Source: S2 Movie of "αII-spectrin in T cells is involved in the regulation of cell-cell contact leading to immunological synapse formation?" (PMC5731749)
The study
The authors deplete αII-spectrin from human Jurkat T cells with shRNA and compare them with control cells during activation. Dynabeads coated with anti-CD3 and anti-CD28 antibodies stand in for an antigen-presenting cell, so the cell-bead contact models an immunological synapse.

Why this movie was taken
It is the control, a live Jurkat T cell given scrambled (SC) shRNA and mixed with the coated beads at 1:1; S1 Movie is the spectrin-knockdown counterpart. According to the methods, cells were co-transfected with Ruby-LifeAct, a red marker of F-actin, and filmed from 48 h after transfection. Two greyscale panels show the same field: left, fluorescence, presumably Ruby-LifeAct (brighter means more F-actin); right, transmitted light, where the dark round object is presumably the bead. There are 44 frames. The methods give one image every 5 min for 12 h at 37°C, but it is unsure that this applies to this clip. No clock or scale bar is visible.

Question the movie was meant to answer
How do the shape of the cell edge and the distribution of F-actin behave over time in a control T cell with an activating bead?

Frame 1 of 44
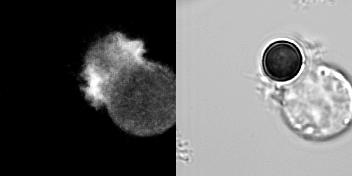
A Jurkat T cell is already engaging its activating bead and has polarised its actin cytoskeleton toward it. The anti-CD3 on the bead ligates the T-cell receptor complex and the anti-CD28 adds costimulation. In T cells generally, this signalling acts through Vav1, Rac1 and WAVE2 to drive Arp2/3-branched actin assembly and cell spreading [PMC12185546]. Spectrin tetramers, which crosslink cortical actin and link it to the membrane, might help shape this response. This control cell should retain αII-spectrin, so it sets the baseline for edge shape and F-actin placement.

LifeAct is concentrated in two ruffled, fringed lobes flanking the bead, and transmitted light shows thin, irregular protrusions in the same places. Weaker signal fills the region between them where the bead sits. The cell may have spread a sheet around or beneath it, but part of this signal could be the bead's own glow: the bead in the knockdown counterpart is faintly visible in fluorescence where no cell covers it. The cell body behind stays round and smooth-edged, with low, diffuse signal that probably includes unbound LifeAct. Protrusive actin assembly is therefore confined to the contact side. The first contact was not filmed, so the age of this synapse is unknown.

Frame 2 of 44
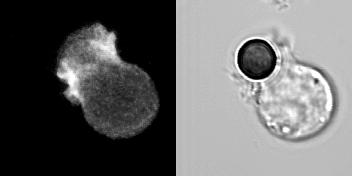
The T cell keeps its polarity toward the bead while remodelling the actin-rich protrusions that hold it. On the upper flank, the LifeAct-labelled sheet now reaches farther along the bead, by roughly a quarter of a bead diameter. Its outer bulge has drawn in, leaving a smoother concave edge that tapers into the cell body. The opposite lobe has changed from a fine fringe to a few broader folds separated by a notch. Local protrusion and retraction therefore proceed together, probably through continuing branched-actin assembly and disassembly; tension may also be smoothing the neck.

The bead stays at nearly the same distance and angle from the cell body, so the contact is mechanically stable. Nearby debris moved with the pair, so their shared displacement is a shift of the field, not migration. That shift exposes the rear of the cell, which is round with only a faint cortical rim, supporting confinement of strong F-actin to the bead side.

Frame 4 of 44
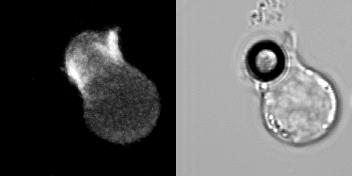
The T cell is consolidating its grip on the bead, replacing ragged ruffles with a smoother actin-rich cup. On the lower flank, the folded lobe and its notch pull in progressively, leaving a compact LifeAct band along the bead's side with only a tiny spike. On the opposite flank, the broad sheet narrows into a steep ridge ending in a fingerlike tip, so protrusion there is reshaped rather than lost. A weaker, smoothly rounded LifeAct margin extends slightly past the bead's outline on its outer side. That margin favours a thin sheet moulded around the bead; the signal directly over the bead is less telling, because the bead may glow itself.

Both flanks now run smoothly from body to bead, giving the cell a pear shape. Disassembly of loose ruffles, together with membrane or actomyosin tension across an adhesive contact, probably produces this outline. Focus also shifted, which could hide some fringe, but the gradual loss in both channels favours real retraction. The bead-to-body distance barely changes, and the rear stays rounded and low in LifeAct, so polarity persists.

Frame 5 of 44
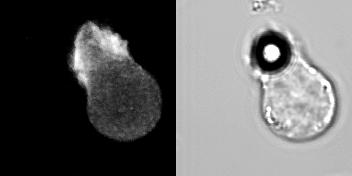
The T cell's actin cup is still being remodelled: it reshapes around the bead while staying anchored to it. The steep ridge with its fingerlike tip is gone. LifeAct now marks a broad, ruffled sheet along that flank, so the ridge probably folded down or spread over the bead rather than simply disassembling. The opposite band persists and has a short fringe again. The two flanks converge on a tapered, actin-containing apex beyond the bead's far side, which suggests that the sheet closes, at least thinly, around the bead. Renewed ruffling means the smoothing in frame 4 was a passing state, not lasting consolidation.

The bead also swings about 5° around the cell body and sits slightly farther from it. The contact therefore holds but is not rigid, perhaps because protrusion and contraction are uneven across the flanks. The bead's altered brightness suggests a focus or height change, so part of this movement may be tilt. The rear remains smooth, round and low in LifeAct.

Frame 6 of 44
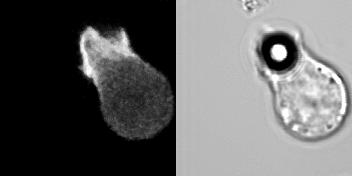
The T cell has drawn the broad ruffled sheet on one flank into a narrow, spike-tipped actin ridge while keeping hold of its bead. The tapered apex seen in frame 5 has opened into two LifeAct-rich prongs, one on each side, that reach slightly past the bead's far edge. The signal between them is weak, so the closure inferred earlier was probably thin or short-lived there. The opposite band stays strong and keeps a small spike. A brighter oblique band also crosses the bead's footprint, perhaps a fold of the sheet or actin at the cup's base.

The bead and body pivot several degrees relative to each other with little change in separation, so the contact acts like a flexible hinge. A smoother, concave edge between bead and body fits renewed membrane or actomyosin tension. Ridges and sheets have now alternated on this flank, suggesting repeated actin assembly and withdrawal, though folding could contribute. The rear remains rounded and low in LifeAct.

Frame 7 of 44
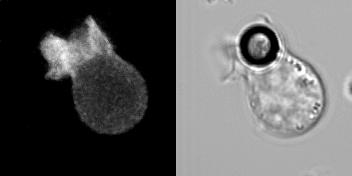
The T cell unfurls a new actin-rich sheet from the flank that had held the compact band, so ruffling now switches sides. LifeAct there spreads into a broad lobe with a footlike lower edge, reaching more than half a bead diameter beyond the bead, and transmitted light shows hazy folds and thin forked strands in the same place. Fresh branched-actin assembly probably drives this flare, although part of the sheet may have peeled off the bead. Focus changed too, which may exaggerate the difference.

On the other flank, the spike-tipped ridge lengthens past the bead's far edge and leans across it. The weak signal between ridge and lobe ends at the bead's own outline, so it may be a thin sheet, the bead's own glow, or both; it does not show that the gap is bridged. Ridge-sheet alternation therefore occurs on both flanks, not just one. A free-standing sheet suggests that protrusion is directed to the contact side without being tightly moulded to the bead. The bead-to-body spacing barely changes, and the rear remains smooth and low in LifeAct, so polarity and attachment persist.

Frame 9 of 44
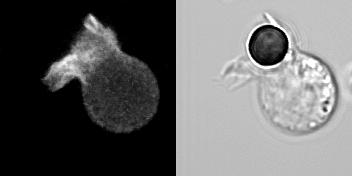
The T cell swings its free actin-rich sheet away from the bead and back toward the cell body, narrowing it as it goes. The lobe first becomes a broad, rounded paddle lying outward, then a tapered flap with bright LifeAct folds and a ragged, two-pointed end. It reaches roughly a bead diameter from its base and is also distinct in transmitted light, so it is a real, unattached lamella. Its actin is probably turning over while its margins curl or contract, although rotation out of the focal plane could contribute to the narrowing.

On the opposite flank, the ridge sharpens into a thin strand along the bead, perhaps a sheet seen edge-on, then opens into a broader ruffle with a split tip beyond the bead. Signal over the bead between the flanks is somewhat stronger than before, so a thin sheet may again cross it; but this signal stops at the bead's outline, and the bead's own glow may contribute. The bead remains attached and the rear stays smooth: the synapse is stable although its surrounding protrusions are not.

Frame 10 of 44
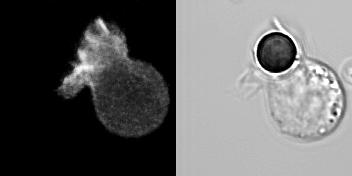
The T cell shifts F-actin from its free flap back toward the bead, so the contact becomes more heavily clad while the stray protrusion shrinks. The flap narrows, draws in slightly and tilts further toward the cell body. Its outer part dims, leaving the strongest LifeAct at its root beside the bead. This pattern fits net disassembly toward the tip with filaments kept or rebuilt at the base, although the flap is also fainter in transmitted light, so some of the dimming may be focus.

Next to that root, a new LifeAct-rich patch forms along the bead's side, and oblique folds cross the bead's footprint where the signal had been weak and even. The opposite flank fills out from a straight slope into a steeper, hazy bulge, while its split tip becomes one bright spike. New assembly or sheets folding over the bead could explain this. The bead-to-body spacing is unchanged and the rear stays smooth, so anchorage persists as actin is redistributed within the contact side.

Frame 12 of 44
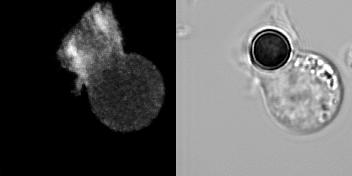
The T cell completes the switch from its stray flap to protrusion around and beyond the bead. The flap first narrows, then shortens to a small forked stub at the neck. Its loss in both channels supports the earlier reading of real withdrawal, probably by net actin disassembly with retraction, rather than focus alone. Beside its root, LifeAct gathers into a strong band along the bead, and a fainter ruffled sheet then flares outward from that band.

On the opposite flank, the single spike gives way to several parallel streaks, then to a broad veil reaching at least half a bead diameter past the bead. The streaks may be actin bundles or pleats in a spreading sheet. A nearly straight margin now links the two flanks, suggesting a membrane stretched between them, with weaker F-actin over the bead's footprint than along its sides. The bead-to-body spacing hardly changes and the rear stays smooth, so protrusion expands from a stable contact.

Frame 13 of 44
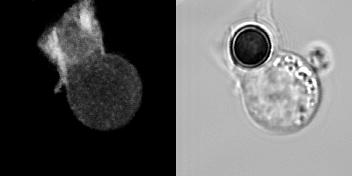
The T cell tightens its actin collar around the bead, replacing hazy ruffles with straighter, sharper edges. On the flank that shed the flap, the LifeAct band narrows into a near-continuous cable-like strip running from beside the bead down the neck, and the old forked stub shrinks to a small hook at its lower end. The ruffled sheet outside this band persists as a pointed fin. The opposite flank trades its hazy margin for a thin, straight actin edge that meets the round body at a sharp angle. Tension between body and bead probably straightens both margins, drawing actin into bundles or folding sheets edge-on.

The veil beyond the bead keeps a bright core, but it now runs out of view, so its growth cannot be judged. LifeAct over the bead is weaker and more even than at the sides. The pair's displacement is mostly a field shift: bead-to-body spacing is unchanged. The granular object beside the body's flank lacks LifeAct and is probably debris, not a bleb.

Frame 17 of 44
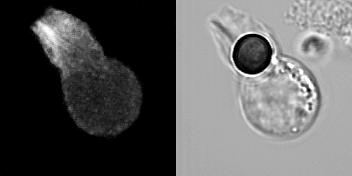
The T cell gathers its separate flanking protrusions into one actin-rich sleeve that encloses the bead's sides and projects nearly a bead diameter beyond it, in line with the bead-body axis. The sharp cable on one flank first holds, then broadens. Meanwhile the bright core of the veil thins to an oblique fold, swings toward that cable and merges with it. The pointed fin is drawn in and the old hook thins to a thread, then disappears, completing the loss of the stray flap.

LifeAct is now strongest beyond the bead, about three and a half times the body level, and weaker at the neck. This suggests that actin is assembling or being kept distally while it is lost near the body, although overlapping folds could also brighten the tip. A dark streak in transmitted light lies near this brightest region, fitting a pleat or edge-on fold. Tension in a shared membrane sheet probably helped join the flanks. The bead sits only slightly closer to the body centre and the rear stays smooth, so attachment and polarity persist. The granular object separates from the body's flank, supporting its identity as debris.

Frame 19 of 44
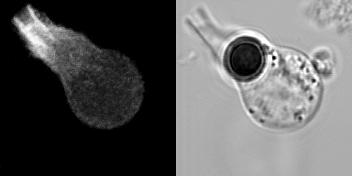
The T cell remodels its actin sleeve into a narrower trunk that reaches about 1.3 bead diameters beyond the bead. The broad side draws in first. LifeAct then resolves into two lengthwise ribs, one already strong and a second that sharpens beside it, with an oblique bridge joining them. They end in two prongs with weaker signal between, and transmitted light shows two matching straight lines, so these are real structures. They could be bundled actin, but the edges of a rolled or pleated sheet seen side-on would look similar. Distal assembly, with membrane tension narrowing the base, would explain the shape.

The bead swings roughly 15° around the body and moves closer to its centre, from about 1.3 to 1.2 bead diameters, so it now overlaps the body more. The contact may be pulling in or tilting; one projection cannot tell. The ribs keep nearly the same direction meanwhile, which hints, without proving it, that the trunk is anchored to the substrate. The round, LifeAct-low rear persists. The unlabelled debris now touches the cell's side, having drifted or been met as the body shifted.

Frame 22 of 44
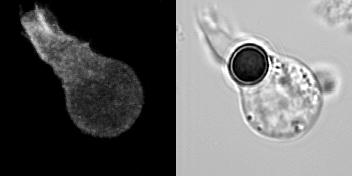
The T cell disperses the strongest actin in its trunk while the trunk still lengthens, from about 1.3 to 1.5 bead diameters beyond the bead, leaving F-actin more evenly spread between tip and neck. The brighter rib first broadens toward its partner, then fades from its base, leaving a thin LifeAct margin; the other rib stays bright near the tip. The cell body brightens by about a tenth as the trunk dims by about a quarter, so bleaching is unlikely. Net filament loss that returns LifeAct to the cytosol, or an unfolding pleat, fits better, although a focus change may contribute. Sparse, hairlike fringes outside the fading flank come and go, and its edge ends up straighter, while a small spike forms on the opposite side of the neck. Minor protrusion and withdrawal therefore continue.

The bead first holds its angle, then swings back by about 6° at similar spacing, and this time the trunk turns back with it. This weakens the earlier hint that the trunk is fixed to the substrate: trunk and bead may move as one unit on a flexible neck. The smooth, LifeAct-low rear persists, so polarity is maintained.

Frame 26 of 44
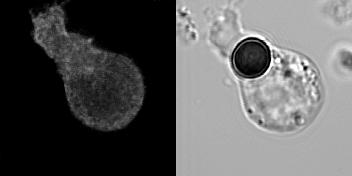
The T cell dismantles the ribbed trunk and draws it into a shorter, ragged knob. The bright rib thins first, then both ribs are lost from LifeAct by frame 24, and the matching straight lines in transmitted light give way to a rounded, irregular outline. The agreement of both channels favours real collapse of bundles or opening of pleats over bleaching, and the body does not dim. Only after this loss does the knob shorten, from about 1.5 bead diameters beyond the bead to just over one, leaving threadlike extensions at its tip that could be retraction fibres or new filopodia. Its LifeAct is now grainy and even, only about one and a half times the body level, so strong actin polarity has weakened although protrusion remains confined to the bead side.

A sharp step forms at the knob's base as it tilts several degrees, while the bead keeps its angle and spacing. The protrusion can therefore bend independently, weakening the idea that trunk and bead move as one unit. Granules beside the bead jostle but stay clustered along one flank. The debris drifts free of the cell, showing no lasting adhesion.

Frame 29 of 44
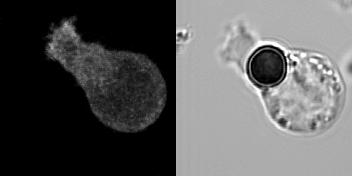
The T cell rebuilds its collapsed knob as a compact, ruffling actin front instead of withdrawing it. LifeAct shifts from an even grain to a brighter rim around a dimmer centre, and the rim grows short spikes while the longer threads at the tip are lost. Renewed actin assembly at the membrane edge, probably Arp2/3-branched with some small bundles, would explain this, although upturned ruffles could also brighten the rim. Front-rear actin polarity is thus partly restored. The knob narrows slightly but still reaches about one bead diameter beyond the bead, so the earlier shortening has largely stopped.

The step at the knob's base softens, recurs briefly on the other side, then smooths into a taper, consistent with shifting tension along the neck. The bead swings roughly 12° around the body and ends at similar spacing; the knob follows by somewhat less, so it now trails the bead slightly, again fitting a flexible hinge. Granules remain against the bead, and a dark streak now runs from them into the body; its identity is unclear. The rear stays smooth and low in LifeAct.

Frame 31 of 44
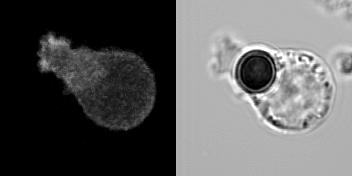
The T cell keeps a ruffling actin front beyond its bead, but pulls it in slightly and redistributes its strongest F-actin. LifeAct, earlier spread along a spiky rim, gathers into blunter patches at the two corners of the tip, with weaker signal between them. Local branched-actin assembly at the corners, with withdrawal of the finer spikes, would explain this, although curled ruffles could also look bright. The front now reaches roughly three-quarters of a bead diameter past the bead.

A shoulder forms low on the neck and leaves a small nub near the bead, matched by a faint bulge in transmitted light, so minor protrusion also occurs at the cup's base. The knob and bead swing the same way by about 10°, and the bead ends slightly closer to the body centre, further supporting a flexible but secure contact. The dark streak blurs while peripheral granules sharpen; focus changed, so this does not show organelle movement. The rear stays smooth and low in LifeAct.

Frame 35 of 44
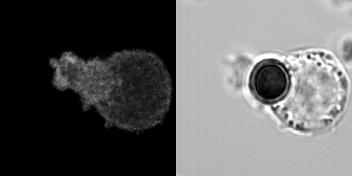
The T cell keeps its actin front at a steady size while its outline divides into three parts: a ruffling knob, a collar at the bead and a rounder body. Notches deepen on both sides of the collar by frame 35. Cortical contraction around the contact could cause this, although the turning cell also shows it from a new angle. The brighter disc at the collar ends at the bead's own outline, even where bead and body overlap, so much of it may be bead glow and it cannot be read as an F-actin collar alone. The knob beyond the bead does not have this problem: it still reaches about three-quarters of a bead diameter past it, so its retraction has slowed. Its bright corners persist until late, then soften into small, blunt lobes, consistent with actin turnover.

The nub at the collar's base becomes a small spike, and another appears farther back on the body's edge, matched by a point in transmitted light. Minor protrusion therefore now extends slightly beyond the contact. Bead and knob swing together by roughly 10–15°, and the bead moves a little closer to the body centre, so the hinge holds while the overlap grows; the rear otherwise stays smooth.

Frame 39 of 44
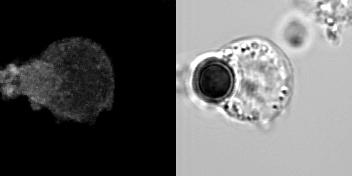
The T cell is forming small protrusions along one side of its body while its actin front beyond the bead holds steady. The spike at the collar's base swells into a blunt, LifeAct-containing lobe, and by frame 39 low bumps and short spikes extend along that side toward the rear. Transmitted light shows a small pointed bulge there too, so part of this is real membrane outgrowth. Weak local actin assembly could drive it, but blebbing or leftover membrane folds are also possible. The rear is therefore no longer smooth throughout, although LifeAct remains much stronger at the bead side.

The knob narrows slightly, and its tip changes from small prongs to grainy bright clumps around a dimmer centre, consistent with continued actin turnover. It stays about two-thirds of a bead diameter long through frame 38, then partly leaves view. Knob and bead swing together by roughly 15°, and the bead moves closer again, from about 0.9 to 0.8 bead diameter from the body centre, so it overlaps the body more. The pair's large final displacement is mostly a field shift, not migration.

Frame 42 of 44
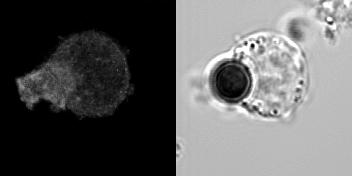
The T cell is flattening its clumped actin knob into a broader, sheet-like front while the contact holds. LifeAct first resolves into a ragged, spiky tip, then loses its bright clumps and becomes more even, ending at a blunt, angular edge. Actin turnover or unfolding ruffles could explain this. The front still reaches about half a bead diameter past the bead, so it is reshaping rather than withdrawing. One flank straightens from tip to body, while an arched notch deepens on the other between the knob's foot and the lobe at the collar; uneven membrane tension is a plausible cause. The three-part outline therefore persists on one side only.

Some earlier bumps along the body's side become lower in LifeAct, though a blunt bulge remains in transmitted light. Faint LifeAct bumps and short spikes now also stud the rear edge, and a tiny spike visible in both channels appears on the opposite shoulder. Small protrusions away from the contact therefore shift position and spread around the body, although each holds little F-actin. Bead and front tilt the same way by roughly 10° or more at similar spacing, and LifeAct remains strongest at the bead side.

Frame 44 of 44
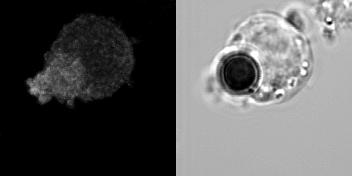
The T cell ends the clip still holding its bead, with its actin front changing again from a flat sheet to a ruffled knob. The blunt, angular tip rounds into bright LifeAct clumps and small lobes, while its reach past the bead stays about half a bead diameter. Continued actin turnover or folding probably explains this. The deep notch becomes shallower as the lobe at the collar shrinks to a small spike, and the opposite, straight flank gains a step where collar meets body. Tension around the neck is therefore probably shifting between sides.

Bead and front swing about 15° around the body at unchanged spacing, so the contact remains flexible. The blunt body bulge and tiny shoulder spike disappear, but other short LifeAct spikes stand on the rear and side edges. Individual protrusions are therefore short-lived, while the bumpy state of the body edge persists. Granules change contrast with focus, so their transport cannot be judged.

Overall, this control cell keeps F-actin concentrated at the bead side while its protrusions repeatedly change shape. Whether this stability depends on spectrin requires comparison with the knockdown.

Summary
Anti-CD3/anti-CD28 on the bead engages receptors on this control Jurkat cell. In T cells generally, such signalling drives Arp2/3-branched actin assembly at the contact [PMC12185546]. Here the cell was already attached and polarised at frame 1, with LifeAct-rich ruffles flanking the bead. Through frames 2–12, sheets, ridges and a free flap formed and withdrew on alternating flanks. By frame 17, the flanks had merged into a sleeve reaching nearly a bead diameter beyond the bead. This became a ribbed trunk that lengthened to about 1.5 bead diameters (frames 19–23), lost its bright ribs by frame 24, shortened to a grainy knob by frame 26, and regained a ruffling rim by frame 29. The front then shortened to about half a bead diameter and kept changing shape until frame 44.

The bead swung around the body without detaching. Spacing was steady until about frame 16; then bead and body centres moved closer, from about 1.4 bead diameters to about 0.8. If frames are 5 min apart, which is uncertain, the clip spans about 215 min.

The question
The control cell keeps F-actin enriched at the bead side throughout, while its edge there ruffles, spreads, folds and retracts repeatedly (frames 1, 7, 17, 29, 44). The remaining body edge is mostly round and smooth until about frame 34; from frame 38 to the end it carries small bumps and spikes, each short-lived. Enrichment beyond the bead peaks in frames 16–20, at about 3.5 times the body level, falls to about 1.5 times by frame 24, and then partly recovers to more than 2 times. The body brightens slightly during that fall, so bleaching does not explain it. Bleaching may contribute to the slower dimming at other times.

Signal directly over the bead is unreliable: late in the clip it ends at the bead's outline, and the bead in the knockdown clip glows faintly by itself. The protrusions past the bead carry the conclusion.

The movie answers the question clearly for this cell but only partly for control cells in general: it shows one cell, in one projection, without first contact. The one cell in the knockdown clip looks different, with LifeAct around its whole spiky rim and no enrichment beside the bead, but one cell each cannot establish spectrin's role.

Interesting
1. The cell extends actin well past the bead (frames 17–25). This could be overshoot of the cup, or spreading on the substrate. The extension is certain; its cause is not. 3D imaging with a membrane marker, on adhesive and non-adhesive surfaces, would separate these.

2. The bead overlaps the body progressively more from about frame 17, first while the trunk is growing and later while the protrusion shortens. The contact may be deepening toward partial engulfment, or the pair may simply have tilted. I am confident of the projected change, not of engulfment. Confocal stacks with a membrane dye, plus an outside-only bead label, would test it; inhibiting myosin II or Arp2/3 would probe the force.

3. Granules line one flank of the body near the bead at frame 17 but look more scattered later. This might reflect organelle transport toward the synapse. Confidence is low, because focus changes and the granules are unlabelled. Live markers for lysosomes, lipid droplets and the centrosome, tracked in 3D with and without nocodazole, would test it.

